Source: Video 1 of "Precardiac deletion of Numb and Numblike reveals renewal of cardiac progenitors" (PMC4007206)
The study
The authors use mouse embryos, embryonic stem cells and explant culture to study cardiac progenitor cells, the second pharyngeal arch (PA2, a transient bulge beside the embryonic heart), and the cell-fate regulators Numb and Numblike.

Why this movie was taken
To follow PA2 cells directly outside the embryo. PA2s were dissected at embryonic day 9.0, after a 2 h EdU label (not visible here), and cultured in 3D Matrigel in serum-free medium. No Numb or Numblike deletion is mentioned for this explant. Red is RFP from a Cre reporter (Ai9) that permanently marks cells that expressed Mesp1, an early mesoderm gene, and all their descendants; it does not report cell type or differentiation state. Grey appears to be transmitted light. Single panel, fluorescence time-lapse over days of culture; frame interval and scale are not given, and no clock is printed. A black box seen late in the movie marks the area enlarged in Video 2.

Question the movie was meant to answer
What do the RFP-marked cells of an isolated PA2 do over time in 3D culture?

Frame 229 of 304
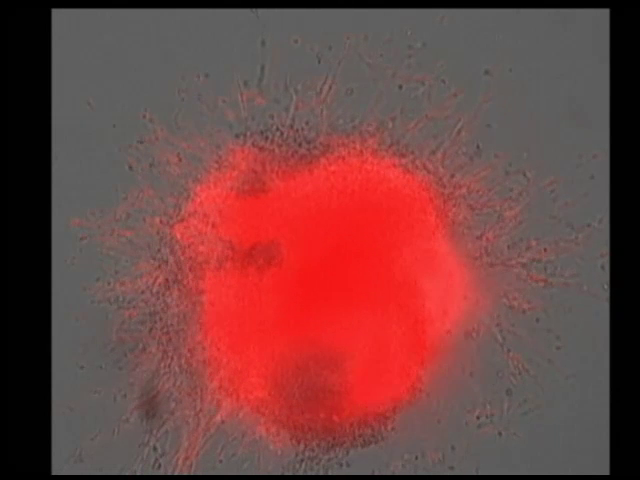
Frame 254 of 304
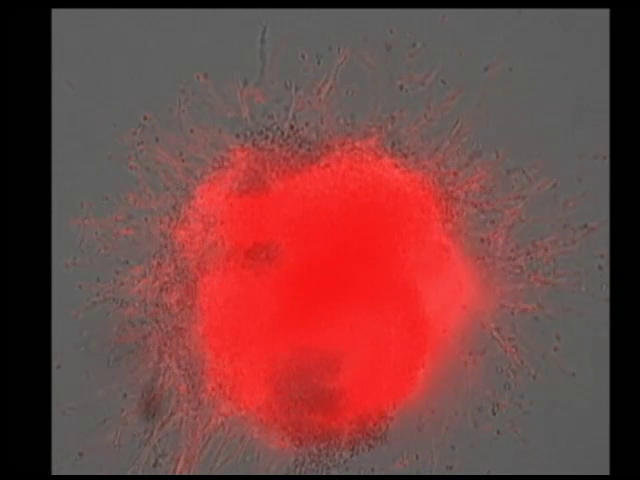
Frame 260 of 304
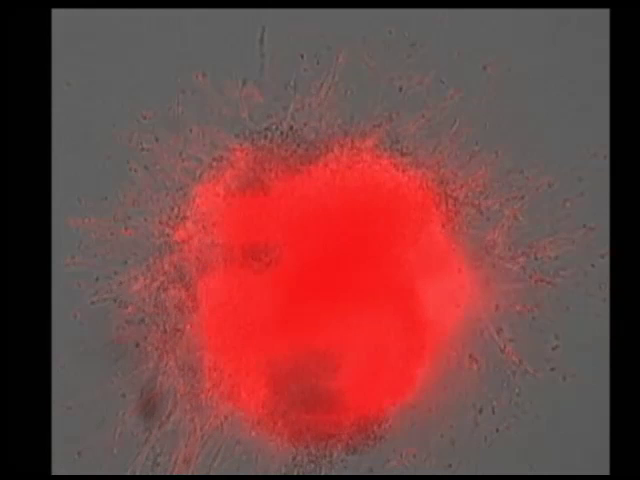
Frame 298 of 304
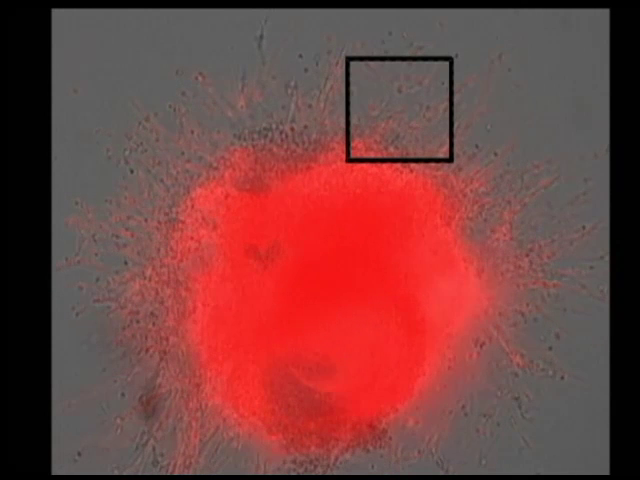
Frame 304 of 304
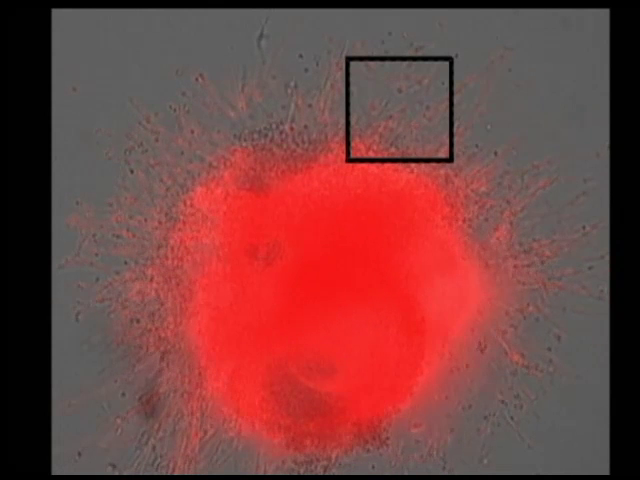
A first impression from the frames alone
A sharp curved RFP-positive tongue forms late and persists. Frames show a blunt notch becoming a thin, curved bright line that splits the dim area into a crescent and a small island, and it stays sharp to the end. RFP build-up in scattered cells would not readily give such an edge. Inference: it may be the crest of a fold, an overlapping tissue lobe, a sheet of cells seen edge-on, or the wall of a lumen or vessel. Organised tissue shape change in an isolated arch would be more than cell crawling.

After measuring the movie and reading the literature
Curved edge appears inside a cultured embryo arch
In the one arch filmed, red-labelled tissue pushes a curved tongue into a dim area late in the movie; its thin bright rim shows partly in transmitted light too, so it may be the edge of a tissue lobe or compartment, but its nature is untested.

The tests that would settle this, an optical stack, raw separate channels through time, stains and replicate explants, cannot be run here. What follows concerns one edge in one of one explant.

The second arch is a mesoderm core among neural crest mesenchyme, ectoderm and endoderm (source paper), so a dim area may hold unlabelled tissue, or labelled tissue that is thin or out of focus (inference).

The observation holds. A dim patch near the lower margin is invaded from the right from about frame 238. By 290-304 a thin curved line parts it into a crescent and a small island. The line lengthens from about 10 px at frame 254 to 55 px at 298, against a background of at most 11 px in 25 sampled earlier frames. It travels about 7 px down-left while the explant's dark core hardly moves. The island is separate only at some thresholds. The paper's own day 8 RFP panel shows the same crescent and island, so the tongue is not a display artefact.

"Sharp RFP-positive" needs correction. The line is raised in green and blue as well as red: 6.0 and 5.4 against 9.9. Its green-to-red ratio, about 0.5, exceeds that of interior red texture, 0.22, though chroma compression limits this argument. The steepest red step lies 2-7 px from the line in frames 268-298 and meets it only at the end. The published RFP panel has a broad band rather than a fine line. Much of the sharpness is therefore probably a refractile edge beside a softer red boundary.

The one clear focus jump (frames 255-258) blurs the line, and growth continues after lower-margin texture has recovered. Slow focal change remains possible, because that texture falls through the movie and a pale region was visible in transmitted light well before. Contouring did not show a closed oval with the line as its rim.

The best reading, at about even odds, is a lobe, fold or compartment edge with RFP+ tissue advancing beside it. The main rival is gradual filling next to an unrelated transmitted-light edge. Cause, tissue identity and three-dimensional form are untested. Arcs also appear early at another dim area, so such edges are not special to the late stage. Neither other movie shows the region.

The source text reports only expansion, migration and beating. Isolated first arches are known to make organised tissue in culture, and Matrigel heart organoids form cavities. What remains is a modest, real but unresolved change of shape.

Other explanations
1. Gradual RFP filling of a dim patch, with the sharp line supplied by a separate transmitted-light edge (about 28%). For: large achromatic part; 2-7 px offset between line and red step over frames 268-298; soft band in the published RFP panel. Against: both appear and strengthen together, lie within a few px, coincide at 304, and the line does carry an R-G ridge of 3.9 late.
2. Slow focal-plane change bringing an existing edge into view (about 17%). For: lower-margin texture falls from 5.31 to 3.25 over the movie and the pale region pre-dates the line. Against: the one clear focus jump weakens the line, and it then lengthens and moves with no further jump.
3. Codec or saturation artefact (about 5%). For: red is near its ceiling and chroma is blocky. Against: it persists over 40 frames, moves smoothly, and the crescent-and-island pattern is in a separately published image.
Within the best explanation, fluid-filled lumen, vessel, epithelial cyst and cartilage nodule cannot be told apart.

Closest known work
Nearest opened: PMC2330031 (passages): E11 mouse first-arch mandibular processes in chemically defined organ culture form Meckel's cartilage and bone. Same: an isolated arch goes on making organised tissue. Different: arch, age, fixed tissue, no labelled mesoderm edge followed live.
PMC8192303 (passages): Matrigel-embedded human heart-forming organoids contain endothelium-lined and foregut-endoderm-lined cavities beside a myocardial layer. Different: stem-cell derived, human, cavities proved by staining.
PMC4007206 (source, opened): same explant; shape visible in day 8 panels but not described.
PMC6461694 (abstract only): cell intercalations shape the mouse mandibular arch.
Left as new: only the live appearance of one curved edge in one second-arch explant.

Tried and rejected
Single focus jump as the cause: rejected, since the line weakens in the defocused frames and keeps growing afterwards. Stage drift: rejected by matching of the dark core; an earlier debris centroid hinted at drift but its weight sat in the window corner, so it was discarded; filament matching was unreliable (0.4-0.5). Purely red line: rejected, green and blue rise too. Purely transmitted-light line: not accepted, a late R-G ridge remains. Red step locked to the line: tested and not upheld for frames 268-298. Line as the rim of a closed pale oval: tested by contouring and not upheld. Brightness against the saturated plateau was not decisive: line Y 96-103, plateau median 100.6. A first control chosen on R-G was biased towards low green change and replaced.

